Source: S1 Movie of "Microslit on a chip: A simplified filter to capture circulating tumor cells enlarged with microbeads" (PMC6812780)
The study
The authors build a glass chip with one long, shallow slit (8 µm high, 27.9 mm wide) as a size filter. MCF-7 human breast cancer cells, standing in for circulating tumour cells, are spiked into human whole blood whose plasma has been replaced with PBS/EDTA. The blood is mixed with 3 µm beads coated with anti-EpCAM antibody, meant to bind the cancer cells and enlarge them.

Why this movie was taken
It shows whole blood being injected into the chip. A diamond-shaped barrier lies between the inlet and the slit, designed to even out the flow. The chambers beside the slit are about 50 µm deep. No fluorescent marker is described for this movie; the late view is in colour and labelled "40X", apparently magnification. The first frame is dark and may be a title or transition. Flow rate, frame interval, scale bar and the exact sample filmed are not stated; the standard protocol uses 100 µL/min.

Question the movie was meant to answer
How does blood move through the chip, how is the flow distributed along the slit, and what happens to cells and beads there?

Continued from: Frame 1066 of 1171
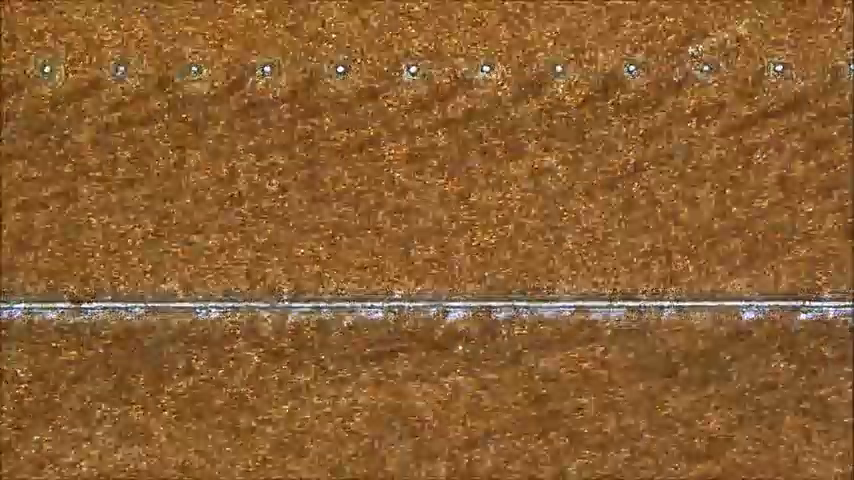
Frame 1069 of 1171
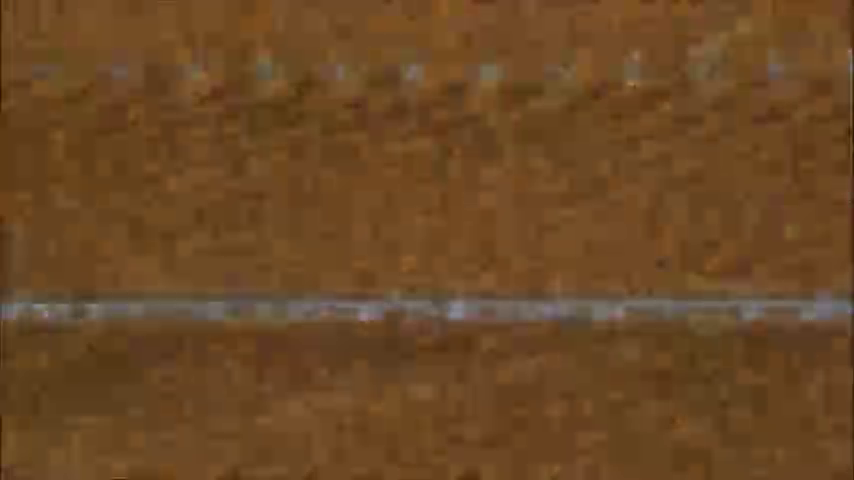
The red cells show no believable change here: blood remains dense on both sides of the filter line, with no packed layer, clear zone or advancing plug. Their fine grain gives way to coarse blocks within a few frames, which could suggest aggregation, but red cells usually take seconds to stack and would not also blur the fixed posts and dim the line. Stopped flow would be expected to freeze the grain rather than erase it. Lost image detail, probably at a transition between views, explains all of this and supports my earlier reading of the softening.

The whitish patches along the line change outline as that detail is lost, so they cannot be taken as beads or cells shifting or escaping. A small dark speck now visible just short of the line could be a cell, debris or part of an incoming view; its abrupt appearance during the blur does not show a cell arriving. Capture remains unproven.

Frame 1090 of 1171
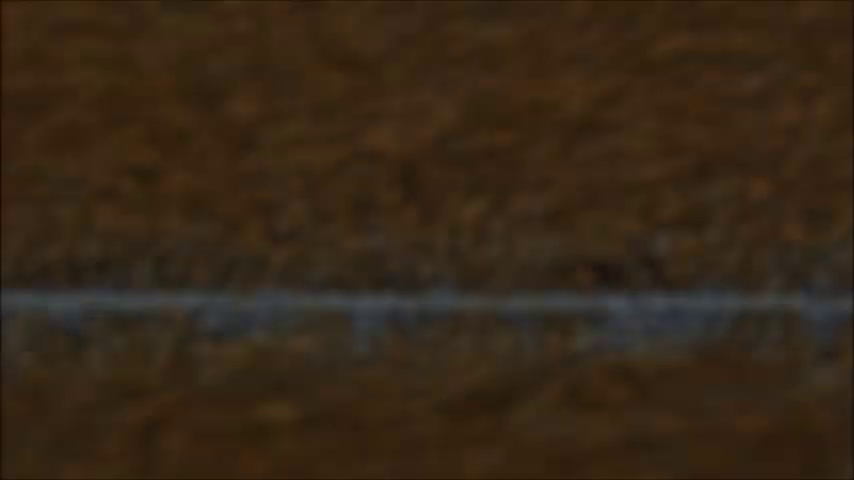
Red cells are probably turning toward the slit and squeezing through most of it, while some gaps stay poor in cells. The fade to black confirms that the previous blur was a transition, and the closer view now fading in shows blood on both sides of the filter line. Away from the line the grain forms streaks nearly parallel to it, and near the line it becomes shorter and more upright, as cells carried along the chamber and then drawn into the slit would appear.

Pale patches hang from the line on its far side, assuming the diamond still lies on the opposite one, and keep their places as the view brightens. A retained bead cluster or large cell could shield each patch from red cells, leaving mostly plasma substitute. The widest patch lies beside dark spots just short of the line, which fits such a blockage. Glass glare remains possible, and no bead or MCF-7 outline is resolved. The mottled greyish band before the line could be retained material, but no growth is visible.

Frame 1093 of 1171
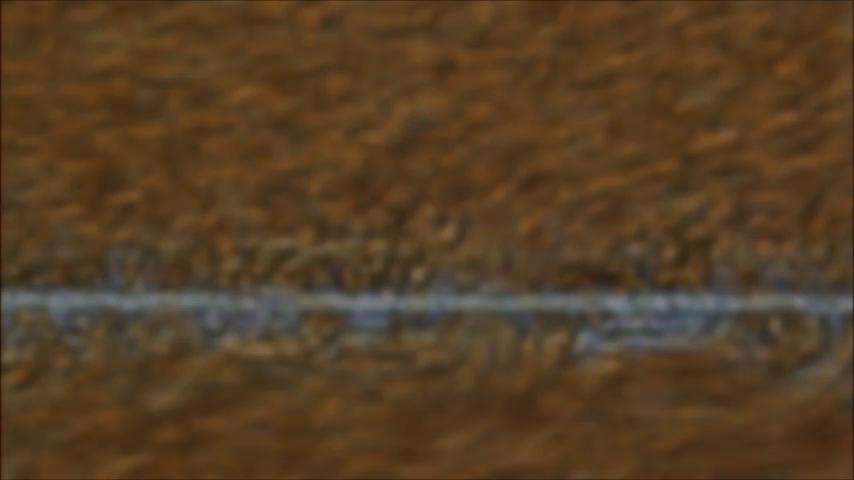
Red cells are probably still streaming into the slit and out again. Their streaks lean the same way in the chambers on both sides and steepen near the line, as they would if blood also travels along each chamber. Viscosity should stop a cell almost at once at this scale, so the slant beyond the line probably reflects the pressure driving blood toward the outlet, not sideways motion kept from the first chamber. The grain has been replaced by the end of the interval, so nothing suggests that flow has stopped.

Next to the line the blood is paler and small rounded grains emerge on both sides. The blood layer probably thins there over sloping etched glass, letting single cells or small groups show. That explains the greyish band better than the retained material I suggested.

The pale patches beyond the line hold their positions as the view brightens, and the dark spot beside the widest one also stays. This supports lasting local blockages that shield the far side from red cells, though no plug grows and no beaded MCF-7 cell can be identified.

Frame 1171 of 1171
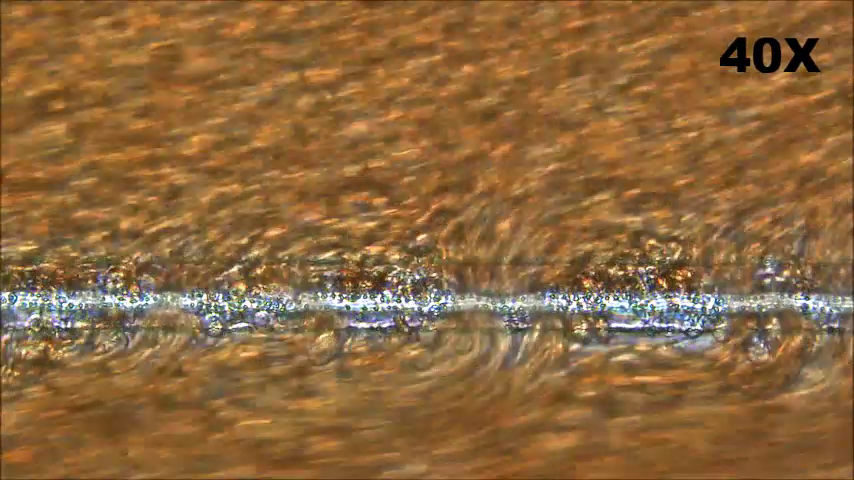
Red cells now clearly leave the chamber through open stretches of the filter, while the stretches between stay obstructed. Their streaks run at about 12° to the line inside the chamber, then steepen to nearly 50° before a wide gap but only about 20° before the neighbouring obstruction. Beyond the gap they emerge steeply and bend away, as fluid rerouted around blockages would.

Tiny fixed rings, much smaller than red cells, crowd the obstructed stretches, but also persist more faintly in the gaps and along the chamber edge. They suit 3 µm beads stuck to the glass, though etched pits are possible. Since blood passes those in the gaps, single beads do not explain the blockages; jammed beads or trapped cells could. Red cells in the dark pockets before the obstructions linger longer than those in the stream, yet are replaced within several frames, so they are slowed rather than permanently trapped.

About ten clear, round bodies, roughly four rings across, stay just beyond the slit while red cells stream past, with no similar group upstream. If the rings are 3 µm beads, the bodies are about 10–12 µm, nearer white cells (about 9 µm) than MCF-7 cells (median 17.5 µm; PMC7782084). They may be white cells that squeezed through and stuck, but etched pits could look alike.

The obstructions do not visibly grow. Tumour-cell capture or escape remains unproven.

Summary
Red cells are flexible enough to fold through an 8 µm slit, while MCF-7 cells wearing anti-EpCAM beads should be too large and stiff to follow. Frames 4–31 show only the title. By frame 163 blood already fills the channel, so its first entry was not caught. From 286 to 346 dense red cells surround a corner of the diamond without visible clots or gaps, as expected with most plasma protein removed and calcium chelated. From 493 to 778 they lie on both sides of the filter line and fill the narrowing passage beside it. From 778 to 994 dark streaks begin at the posts and curve into the slit from both arms of the diamond, meeting at a pale, slow seam off its tip. At 10X (1066) no packed layer builds. At 40X (1090–1171) red cells stream through open gaps between obstructed stretches crowded with tiny rings, probably beads. These obstructions do not visibly grow.

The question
The movie answers partly. Blood reaches both sides of the diamond and all the filter stretches viewed (286–994), runs along each arm and is drawn through the slit, steeply near the seam and more obliquely farther away. Red cells cross the slit, most clearly at 1104–1171. The seam lies off the tip, so the arms probably do not deliver equally there, but no speeds can be read and the views never compare the whole slit at once. At 40X, flow is locally uneven, diverted around obstructions through open gaps. Beads are probably held along the slit, although etched texture could produce similar rings. Round bodies rest just beyond it. No MCF-7 cell is identifiable, and without a tumour-cell label or collected outflow the movie cannot show whether any were captured or escaped.

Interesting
1. A pale seam persists off the diamond's tip and bends on past the filter (778–994). Cells linger in it beside the glass while those in the arms are rapidly replaced, so two streams probably stagnate there. Confident that it is a flow feature, less that it is poor in cells. Vary flow and haematocrit, and track labelled red cells and platelets at high speed.

2. Obstructed stretches alternate with open gaps, with slowed red cells before them and pale lees beyond (1090–1171). Rings also sit in open gaps, so single beads do not block; jammed beads or trapped cells might, speeding flow through the gaps, where soft MCF-7 cells could be forced through. Confident about diversion, less about its cause. Compare blood with and without beads or MCF-7 cells, measuring pressure, haemolysis and escaped cells.

3. About ten round bodies, some 10–12 µm wide if the rings are 3 µm beads, stay just past the slit (1104–1171). They may be white cells that squeezed through and stuck, contaminating the outflow side, or etched pits. Low confidence. Image the empty chip, then stain for nuclei, CD45 and cytokeratin.

4. A grainy clump stays at a post before the slit without growing (704–970). It is probably around a tenth of a millimetre long, too large for one beaded cell. Beads may cross-link cells, or simply aggregate, so material could be lost before the filter. Low confidence; debris is plausible. Use uncoated beads as a control.

